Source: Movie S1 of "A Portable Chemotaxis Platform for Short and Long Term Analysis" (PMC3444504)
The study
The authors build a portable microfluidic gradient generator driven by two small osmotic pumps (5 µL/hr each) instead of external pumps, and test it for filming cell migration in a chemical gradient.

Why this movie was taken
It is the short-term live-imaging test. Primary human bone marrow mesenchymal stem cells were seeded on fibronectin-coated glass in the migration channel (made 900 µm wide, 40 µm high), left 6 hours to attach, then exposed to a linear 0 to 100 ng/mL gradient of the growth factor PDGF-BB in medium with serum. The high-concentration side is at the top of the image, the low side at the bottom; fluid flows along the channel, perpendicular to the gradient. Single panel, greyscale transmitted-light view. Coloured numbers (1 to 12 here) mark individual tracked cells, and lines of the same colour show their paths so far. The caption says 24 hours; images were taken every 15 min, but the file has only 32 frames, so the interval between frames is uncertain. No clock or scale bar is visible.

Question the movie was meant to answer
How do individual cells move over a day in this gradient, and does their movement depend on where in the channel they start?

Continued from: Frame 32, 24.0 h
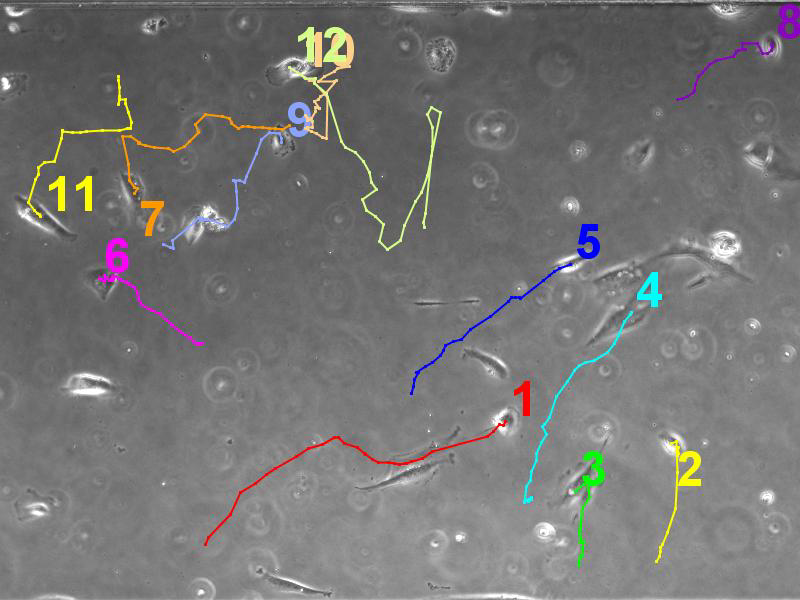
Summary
These mesenchymal stem cells crawl individually: a front advances, the body and tail lag on fibronectin adhesions, then contraction pulls them forward. Integrin grip, actin protrusion and myosin pulling are known from other work; the movie shows only their shape effects. Cell 12 elongated and released by 2.3 h, cell 2 by 4.6 to 5.4 h, and cell 4 was freed by tail release by 8.5 h.

Direction was flexible. Cell 12 collapsed its PDGF-facing end at 6.2 h, travelled back, then turned upgradient by 11.6 h as its ruffle moved around its edge. Contact shaped some paths. Cell 1 broke from a partner by 3.1 h, and cell 7 changed axis after contact at 10.1 h. Cell 5 overlapped a companion from 4.6 h and lost it by 12.4 h, then stalled against the large spread cell until that companion probably left the large cell's edge at 15.5 h. Many cells became more compact; cell 2 hardly moved after 6.2 h and cell 6 nearly stopped late on. Opposing paths along the channel argue against flow simply carrying cells. The sharp shifts after 19.4 h suggest uneven recording intervals, so I do not trust speeds.

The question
The movie answers partly. Individual cells move in steps, pauses and turns. Comparing 0.0 and 24.0 h, all six lower-half cells (1 to 6) end nearer PDGF, by roughly 100 to 290 µm if the field spans the 900 µm channel. Among high-side cells, 8, 9 and 12 climb, 7 and 11 descend by about 100 and 210 µm, and 10 ends level. Nine of twelve therefore climb clearly, but contact makes 10 and 12 uncertain after 20.1 h, and overlap makes 5 uncertain after 4.6 h.

Cells starting lower tended to gain more (rank correlation about 0.6, twelve cells), as a steeper relative gradient would predict. But walls limit cells starting beside them and could produce the same trend, neighbours differed (13.2, 18.6 h), the sample is small, and no uniform-PDGF or gradient-free control is shown.

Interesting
1. Cell 12 turned in two ways: spindle collapse (6.2 to 7.0 h) and ruffle migration around a compact body (10.8 to 11.6 h). Cell shape may set how a cell repolarizes. I am confident of both turns, less of the rule. Rac and myosin reporters, with myosin, PI3K or PLC inhibition, would test it.

2. Several long spindles and branched cells became compact and ruffled between 0.0 and 18.6 h, though some stayed elongated. This could reflect PDGF signalling, weakening adhesion or culture stress. I am fairly sure of the change, unsure of its cause. Compare gradient, uniform and no PDGF under the same flow, with adhesion and viability markers.

3. The large spread cell's process along the channel was left behind as a thin strand. The link to its cell thinned to a thread from 4.6 h, was gone by 11.6 h, and the strand persists at 24.0 h. It could be a detached cell fragment or retraction fibre. I am confident it persists, unsure what it is. Membrane, actin and nuclear labels would identify it, and would show whether passing cells follow it.

